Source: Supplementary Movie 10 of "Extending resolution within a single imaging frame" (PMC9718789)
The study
The authors introduce Mean-Shift Super Resolution (MSSR), an algorithm applied to single fluorescence images (sf-MSSR) or to image stacks, and test it on simulated data, calibration samples and a range of fixed and living specimens.

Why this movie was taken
It is one of the live-cell tests. LLC-PK1 (pig kidney epithelial) cells stably express mEmerald-EB3 (green), a marker of growing microtubule ends; no drug treatment is stated. Imaging used a 100x/1.47 NA objective, 488 nm excitation, 100 ms exposure, 43 nm pixels, 37 °C and 5% CO2. The large left panel is labelled 'diffraction-limited' (raw) above and 'sf-MSSR0' (processed, order 0) below; these appear to be the upper and lower parts of one field. The two right panels appear to enlarge the boxed areas, each split into a raw part (top or left) and a processed part (bottom or right). The printed clock runs from 0 to 332 s, about 2 s per frame. Scale bar 5 µm (left panel).

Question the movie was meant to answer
Where are the EB3-labelled structures and how do they behave over time, and how do they look in the raw and the processed images?

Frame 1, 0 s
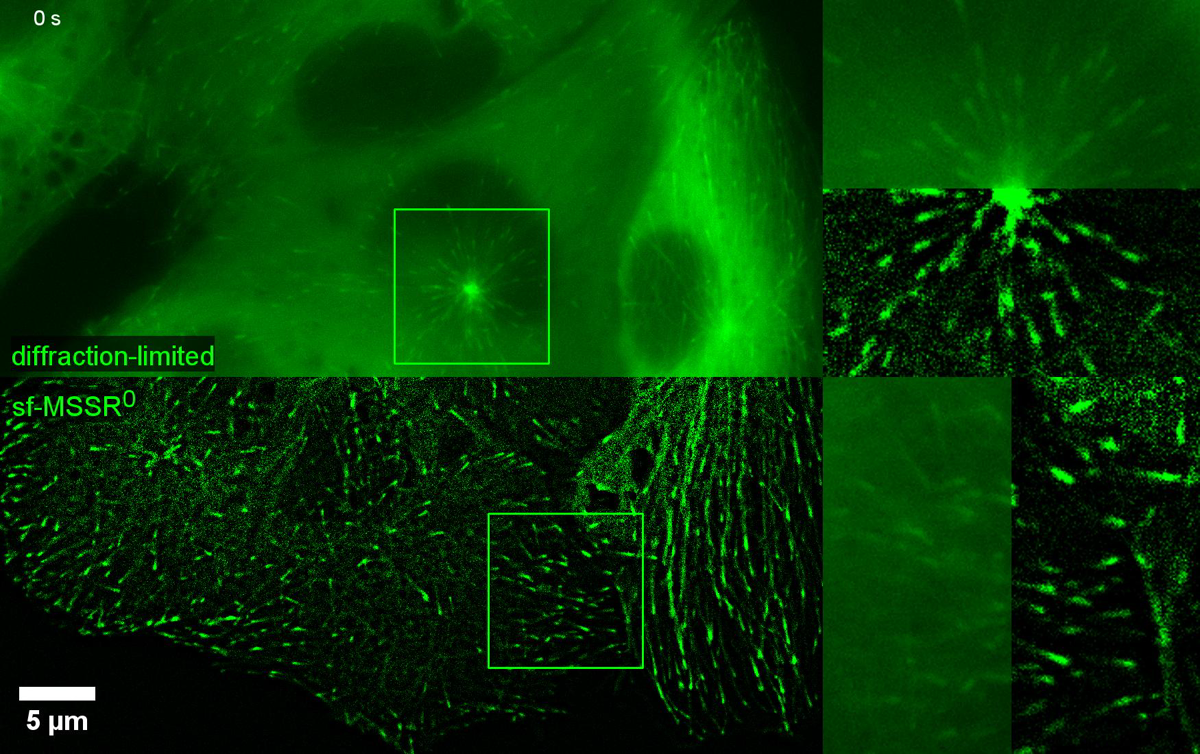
These are pig kidney epithelial cells, apparently in interphase, with dark oval nuclei that exclude mEmerald-EB3. In such cells, microtubules grow by adding GTP-tubulin at their plus ends. EB3 binds the young, not yet fully hydrolysed lattice there and falls off as it matures, so each growing end carries a short comet while pausing or shrinking ends lose theirs. The movie will test where ends grow and in which direction, and whether sf-MSSR makes them easier to follow.

In this frame many ends are growing at once. Beside a nucleus, comets radiate from a bright focus, almost certainly a centrosome, where γ-tubulin complexes normally nucleate microtubules; one still image cannot show outward movement. Toward the free margin, the comets are dense and mostly point at the edge, as expected if plus ends face the periphery. In the elongated neighbouring cell, EB3 marks long parallel tracks as well as comets, probably because higher expression spills onto older lattice or because microtubules are closely aligned.

The raw haze is probably soluble EB3 plus out-of-focus comets. Processing suppresses it and isolates comets, but alters relative intensities, so processed brightness should not be read as EB3 amount, and the fine speckle between comets is probably amplified noise.

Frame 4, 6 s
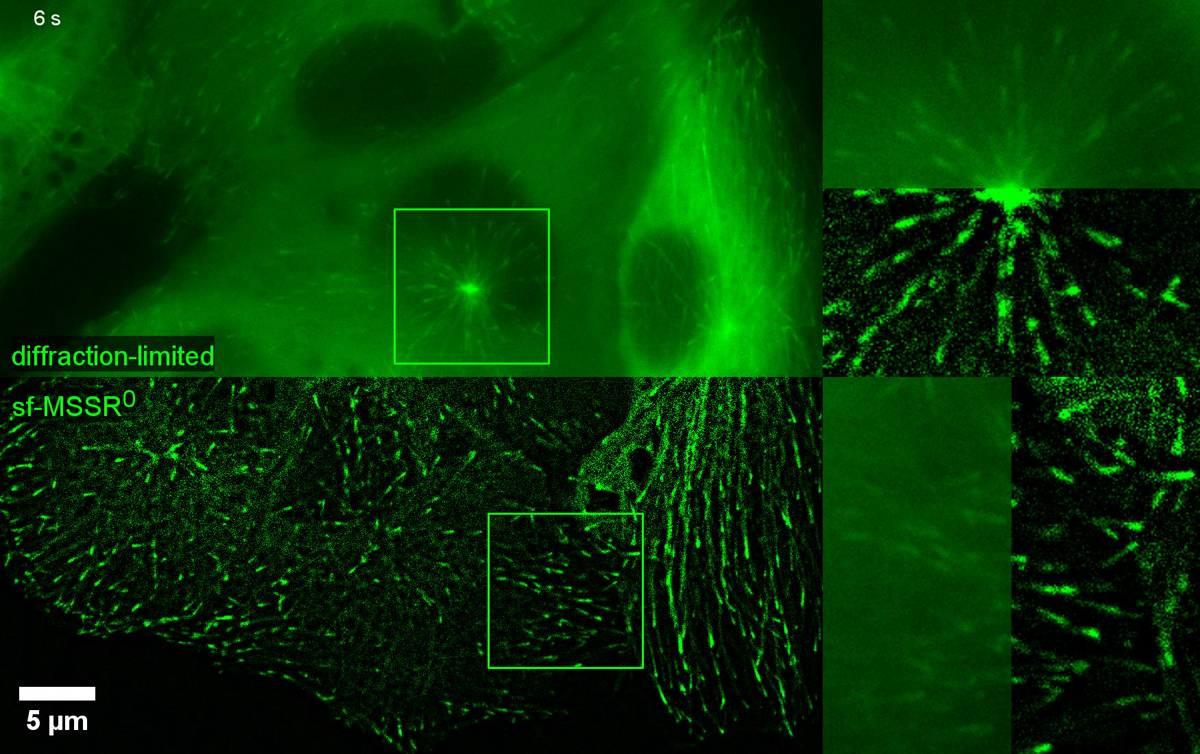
The microtubule ends are now seen growing: comets around the bright focus have moved outward along their radial paths, while the focus itself stays put. This supports the centrosome reading, with plus ends facing away from it. Most comets that can be followed advanced about 0.3–0.9 µm in 6 s, with a median near 5 µm/min; only a few approach 10 µm/min. Means of 8.5–11.5 µm/min have been reported for LLC-PK1 cells with labelled tubulin (PMC5962052), so typical growth here is rather slow. Each comet keeps its short length as it travels, as expected if EB3 binds fresh lattice at the front and leaves ageing lattice behind. Streaks also lengthen outward from the focus, probably microtubules newly nucleated or regrowing there.

In the lower enlarged region, several ends advance toward the elongated neighbour, but at least one barely moves, so growth speeds differ between microtubules. Their paths point back to another radial focus, about 17 µm from the enlarged centrosome, so they probably belong to a different array. The neighbour's long tracks persist, but comets along them move toward its tapering free end. These tracks therefore carry growing plus ends too, even if some EB3 also sits on older lattice. Overall comet density looks unchanged, suggesting steady turnover.

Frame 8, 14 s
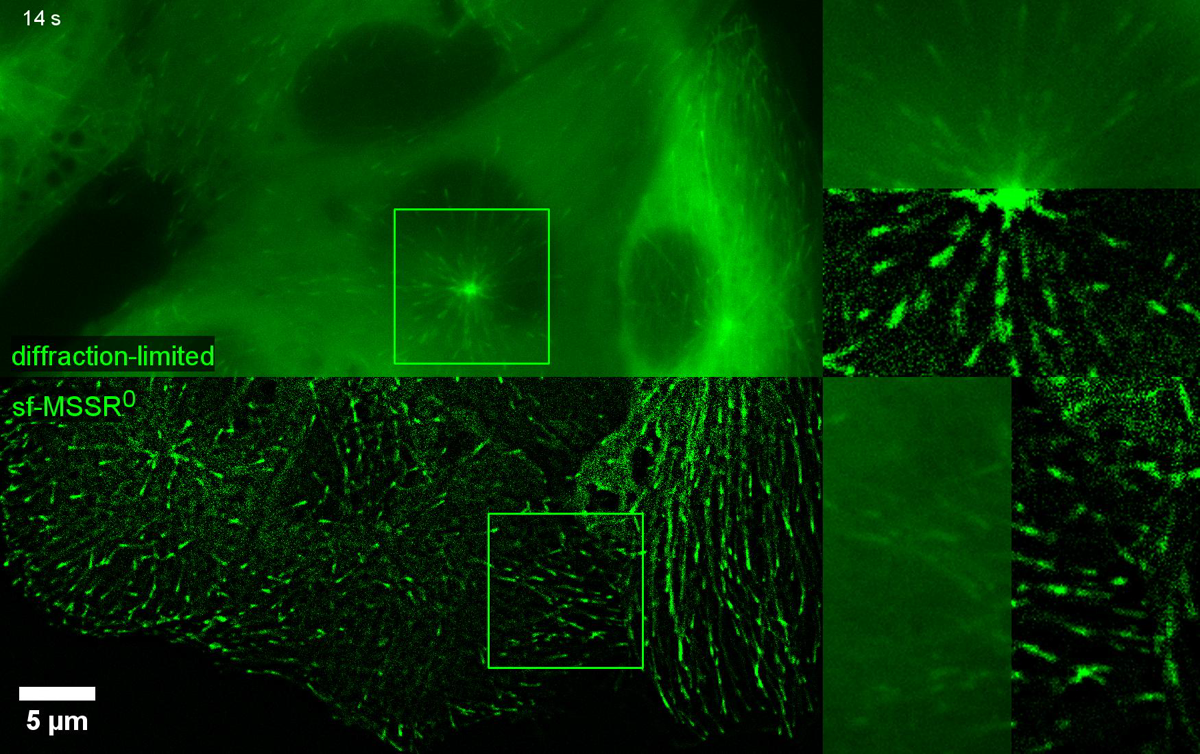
Individual plus ends now take different courses while the array as a whole stays steady. On one side of the centrosome, two comets that can be followed each advance about 0.8 µm in 8 s, roughly 6 µm/min, close to the typical speed. They move steadily outward and stay compact, as expected if GTP-tubulin addition keeps pace with lattice maturation behind the tip.

On the opposite side, a bright comet moves only about 0.2–0.3 µm, and its streak shortens to a compact spot that keeps its EB3. Growth has probably slowed, so less fresh lattice lies behind the tip; an end that had stopped should lose its comet. Tilting out of focus could also shorten it, and EB3 cannot show shrinkage.

A pair of converging comets near the border with the elongated neighbour also fades, perhaps because growth stalls at the cell edge. Other ends still emerge from the centrosome, so new growth appears to offset these losses. The neighbour's long tracks and the free margin hold their positions.

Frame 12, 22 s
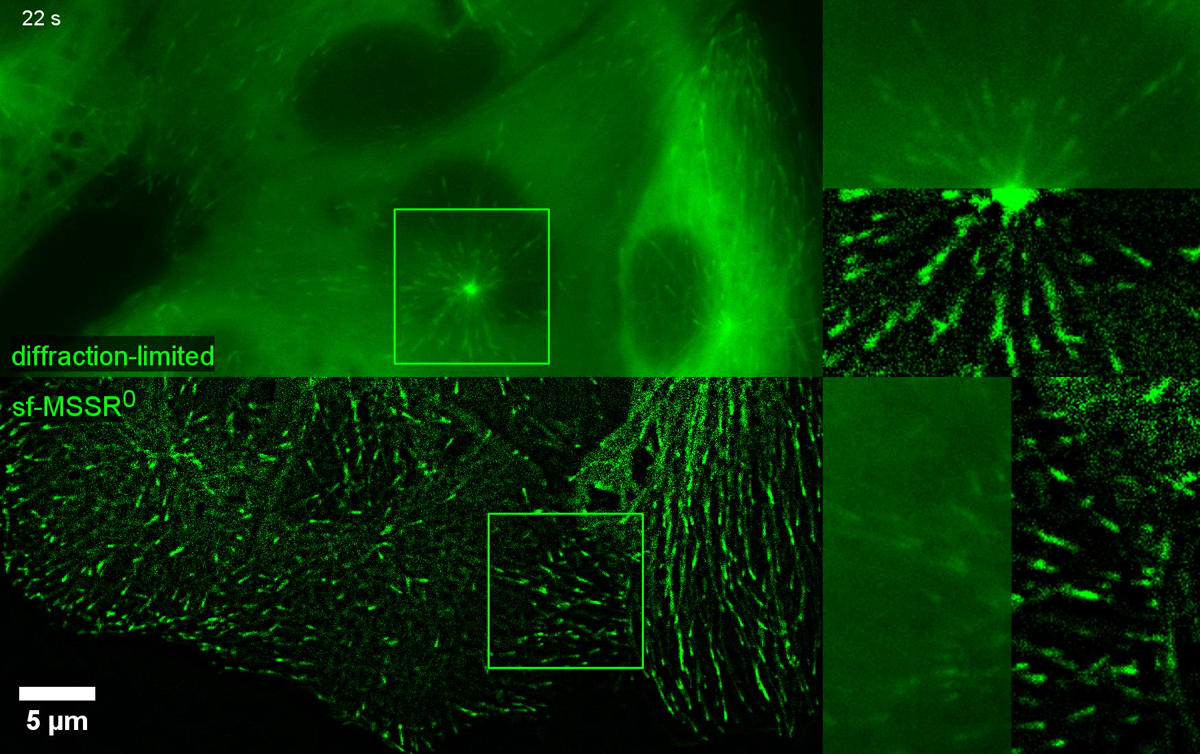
Growing ends keep leaving the centrosome, and comet shape now appears to track growth rate. One outward comet barely advances for about 4 s as a compact spot, then speeds up and stretches into a longer streak. This is the expected pattern, since EB3 comet length follows recent growth speed in other cultured cells (PMC8606533): faster GTP-tubulin addition leaves more young lattice for EB3 to bind before it matures, although processing makes exact lengths unreliable. On the flank facing the elongated neighbour, the end that had slowed brightens by 18 s and gains about 0.5 µm by 22 s, so it slowed without collapsing. Other followed ends advance about 0.5–0.8 µm in 8 s, roughly 4–6 µm/min, close to the typical speed. One comet that was joined to the centrosome by a continuous streak now stands clear of it, consistent with EB3 leaving the older lattice behind.

Near the elongated neighbour, most ends still advance toward the border, but one comet hardly moves yet keeps its EB3. A truly paused end should lose it, so this microtubule may be growing very slowly or steeply in depth. Beside the centrosome, one streak becomes hooked, either a bending microtubule or two overlapping comets.

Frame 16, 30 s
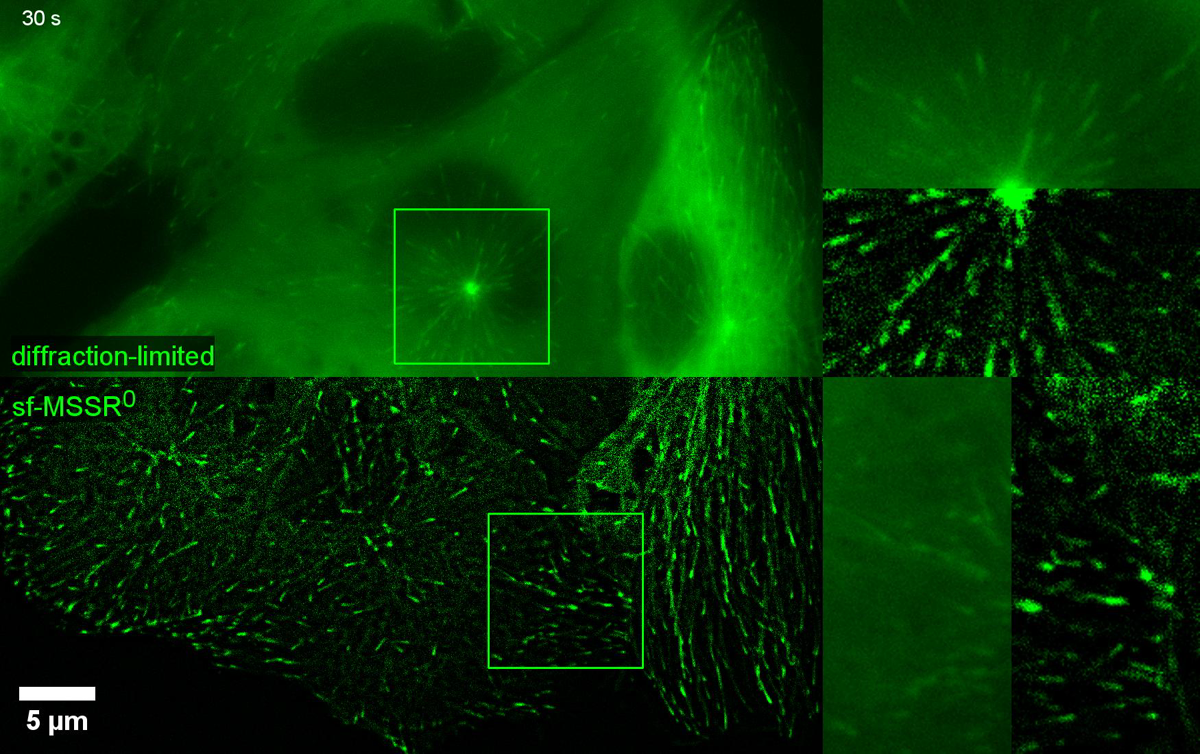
Growth along shared radial tracks is now the clearest behaviour around the centrosome. One streak's leading edge advances about 1.3 µm in 8 s, roughly 10 µm/min and near the top of the earlier range, while its trailing signal stretches to about 2.5 µm. One comet is unlikely to be that long: EB3-binding sites last only about 2 s in other cultured cells (PMC8606533), enough for a tail well under 1 µm at this speed. The uneven signal also suggests several ends growing in succession along closely aligned microtubules. In the raw image, another streak extends from the centrosome, further evidence of new outward growth there.

The hooked streak separates, and one comet moves away on its own path, which favours two overlapping ends over a bending microtubule. Another outward comet slows and fades, probably as its EB3-binding cap shrinks, although it may have left focus.

Near the elongated neighbour, most ends still advance toward the border. The nearly stationary comet noted earlier moves only about 0.2 µm and now dims, fitting very slow growth that is giving way to a pause.

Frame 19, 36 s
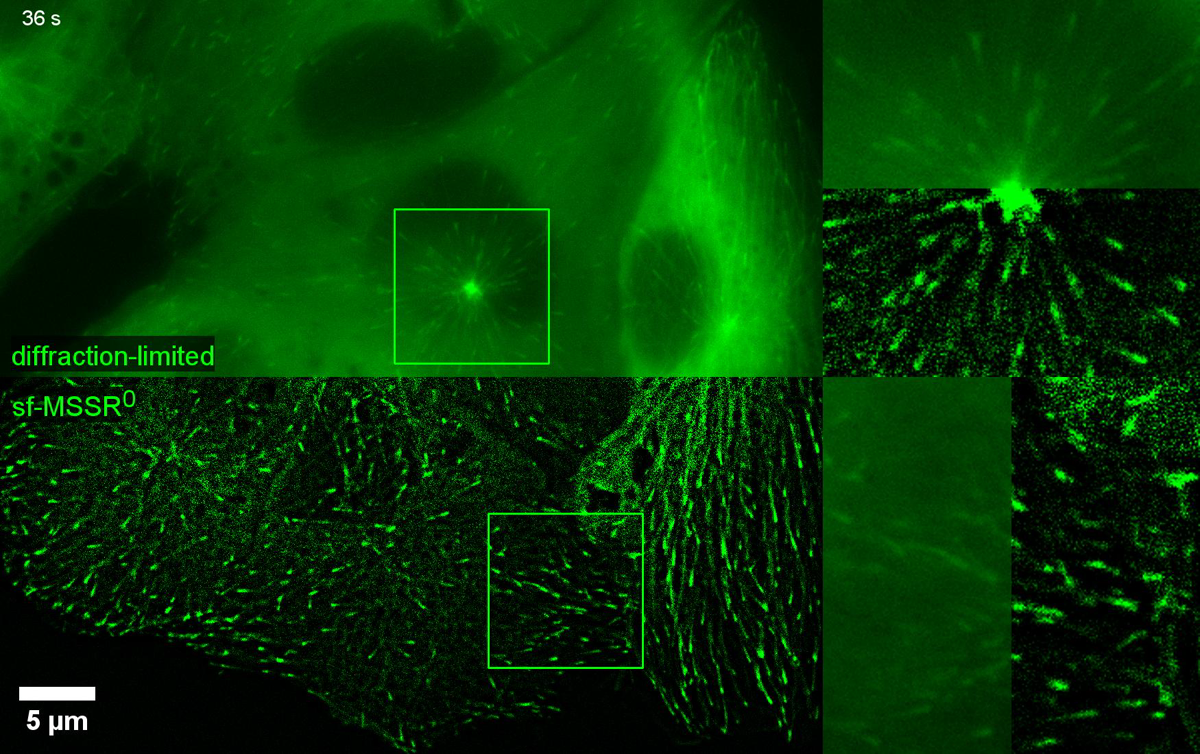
Microtubule ends that were growing along shared tracks now separate, supporting the earlier reading of the long streak as several ends in succession. The roughly 2.5 µm streak beside the centrosome breaks into separate comets strung along the same radial line; a single fast comet should have travelled as one piece. Nearby, a compact comet on almost the same path gains only about 0.5 µm in 6 s (roughly 5 µm/min), so ends starting from the same centrosome still grow at different rates.

On the other side, one comet advances about 0.7 µm (about 7 µm/min), and several more become distinct and move outward. These could be restarted microtubules or ends entering focus, and stronger processed speckle makes brightness a poor guide. Fresh short streaks at the centrosome suggest continued nucleation.

At the border with the elongated neighbour, two bright comets dim with little advance, again consistent with growth stalling at the cell edge. The neighbour's tracks hold.

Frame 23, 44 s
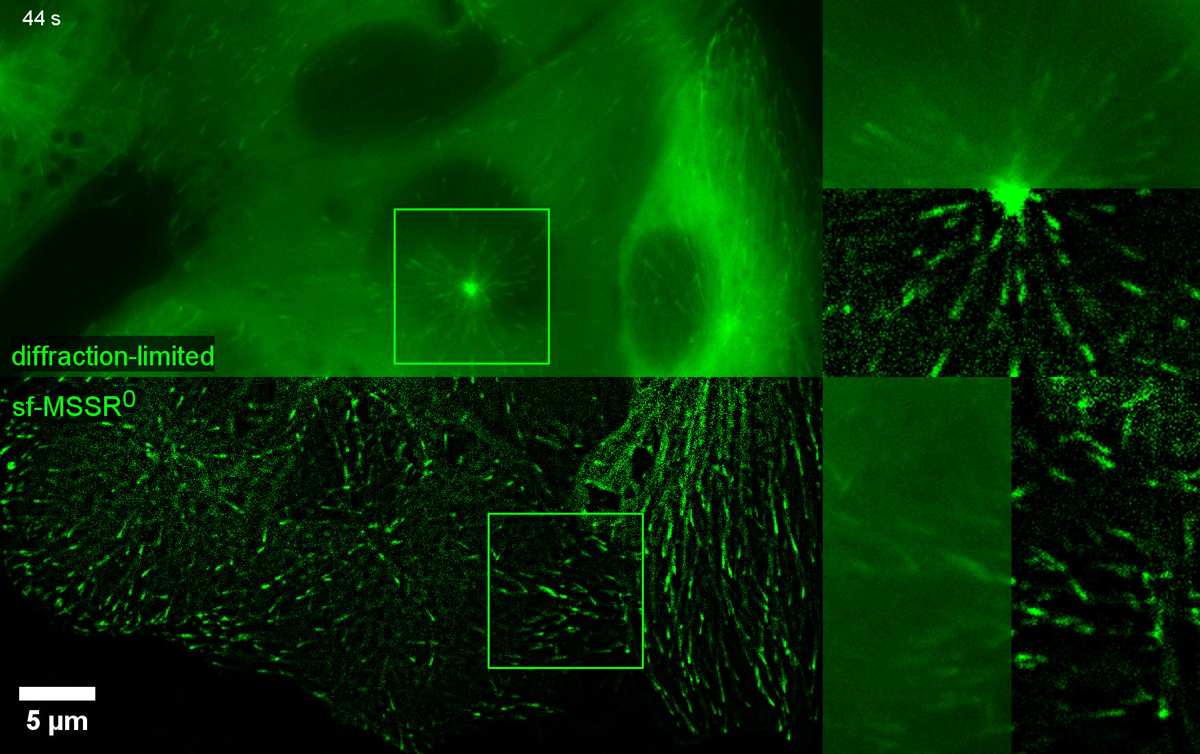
Centrosomal microtubule growth continues as older ends drop out, so renewal of the array can be seen here. A new comet appears at the edge of the centrosome, advances roughly 0.6 µm in 6 s (about 6 µm/min) and ends clear of it. It probably marks a newly nucleated microtubule, although a regrowing end would look the same. Two side-by-side comets below the centrosome advance about 0.7 µm over 8 s at nearly equal pace, so neighbouring ends can also grow at matching rates.

Farther out, several comets advance only about 0.3 µm, suggesting that growth there is slow. They also dim, but the processed signal drops by about a fifth everywhere while raw comet contrast holds, so this dimming alone does not show loss of EB3.

Toward the elongated neighbour, one comet advances about 0.8 µm while another nearby stays in place and fades, as expected for a pause. A bright EB3 patch at the border also largely disappears, more than the overall dimming would explain; growth may have stopped there, though shrinkage itself is invisible.

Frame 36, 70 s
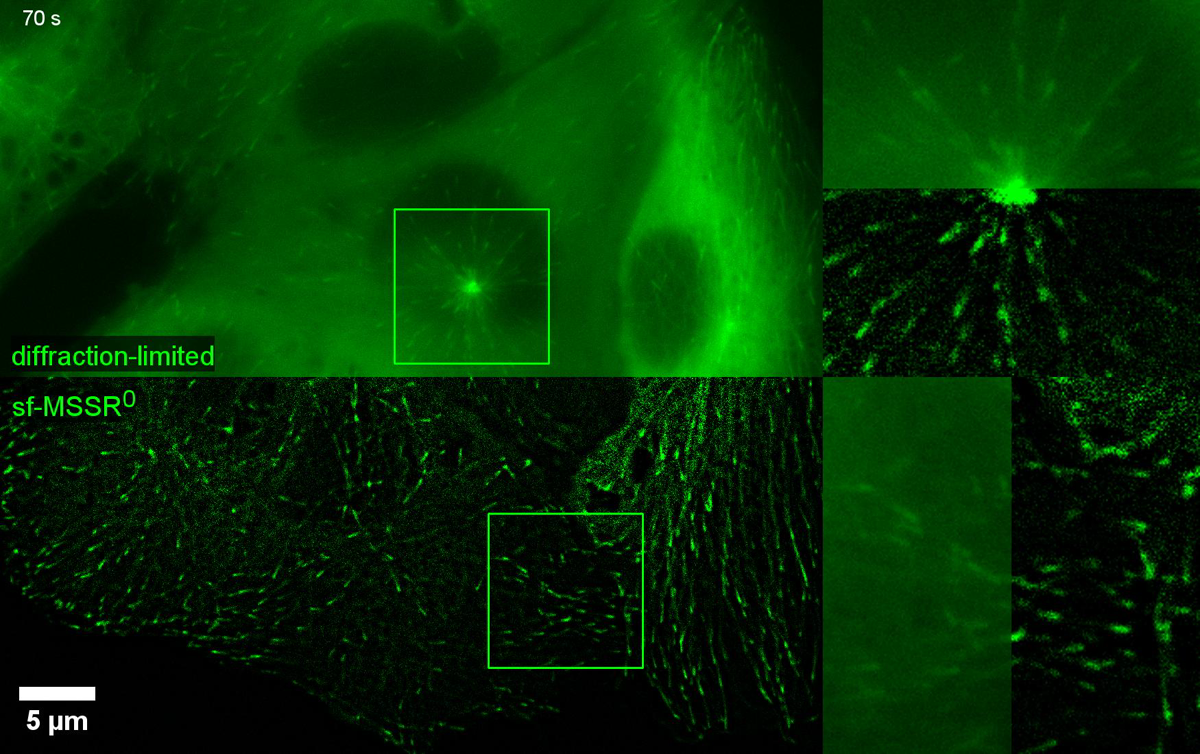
Over these 26 s, the centrosomal array replaces most of its growing ends while keeping its radial layout. At the speeds measured earlier, an end could travel roughly 2–4 µm in this time, so most comets seen now are different microtubules or later growth episodes. One comet that can be followed late in the interval advances about 0.8 µm in 8 s (about 6 µm/min), so growth has not noticeably slowed. The processed signal dims across the field near 48 s without a matching raw change, so fainter comets then need not mean less growth.

Directly below the centrosome, EB3 first builds into a long streak and then resolves into a string of separate comets. This repeats the earlier pattern and strengthens the idea that successive ends grow along aligned microtubules. One flank now holds few comets while the opposite flank remains busy, probably through chance variation in nucleation or regrowth, or because ends left focus.

Toward the elongated neighbour, comets still approach the border. Along the border itself runs a line of EB3, and one end grows along it for about 2 µm from 44 to 68 s (5–6 µm/min). It heads toward the neighbour's tapering end, as the neighbour's own comets do, so the line is most simply the neighbour's outermost microtubules, although an end deflected by the border is possible.

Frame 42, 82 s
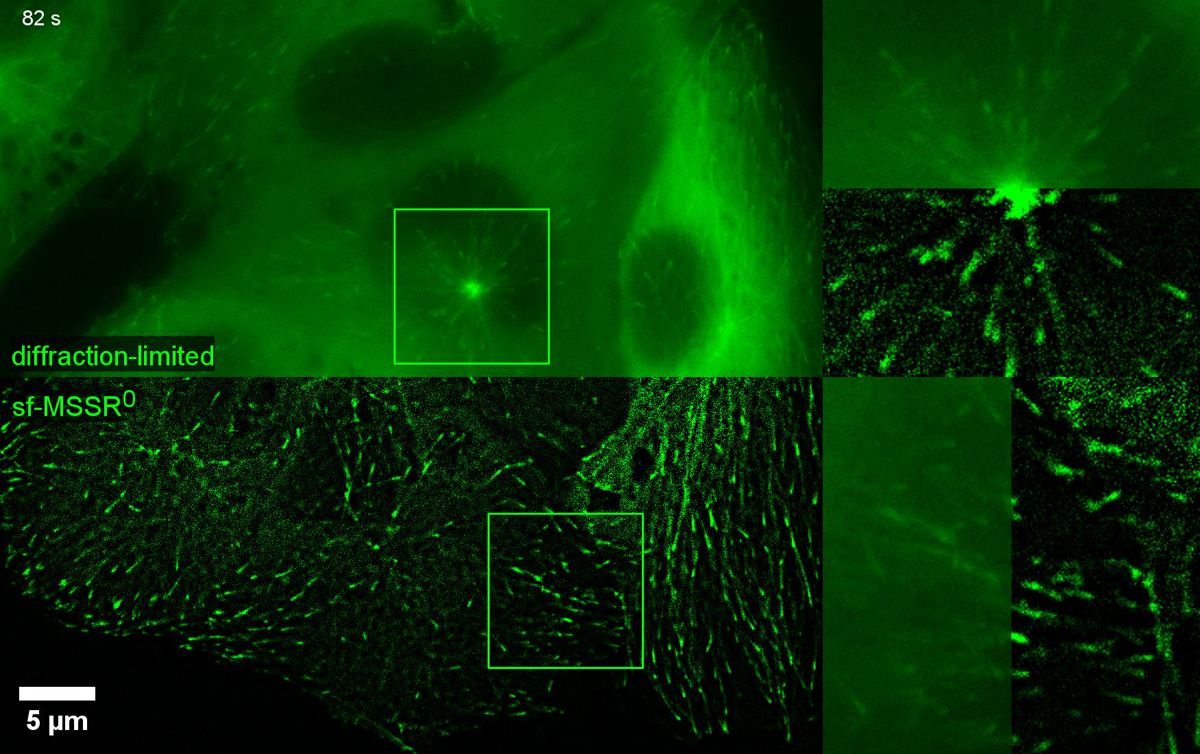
The flank of the centrosome that had few comets at 70 s gains several, so that gap was temporary, as expected if nucleation, regrowth or focus varies by chance. One of these ends advances only about 0.3 µm in 4 s (roughly 4 µm/min). Directly below the centrosome, the string of comets thins as compact ends continue outward, and the radial layout holds.

Toward the elongated neighbour, one comet can be followed in the raw image for about 1.1 µm over 10 s (roughly 6–7 µm/min), so this growth is not a product of processing. Several ends share its oblique track, suggesting that aligned growth also occurs far from the centrosome. Nearer the border, one comet stalls for several seconds and then fades, fitting loss of EB3-binding lattice as growth stops. The curved EB3 streak along the neighbour's margin breaks up, so it was probably several overlapping ends, whereas the straighter boundary signal persists, perhaps on the neighbour's own microtubules.

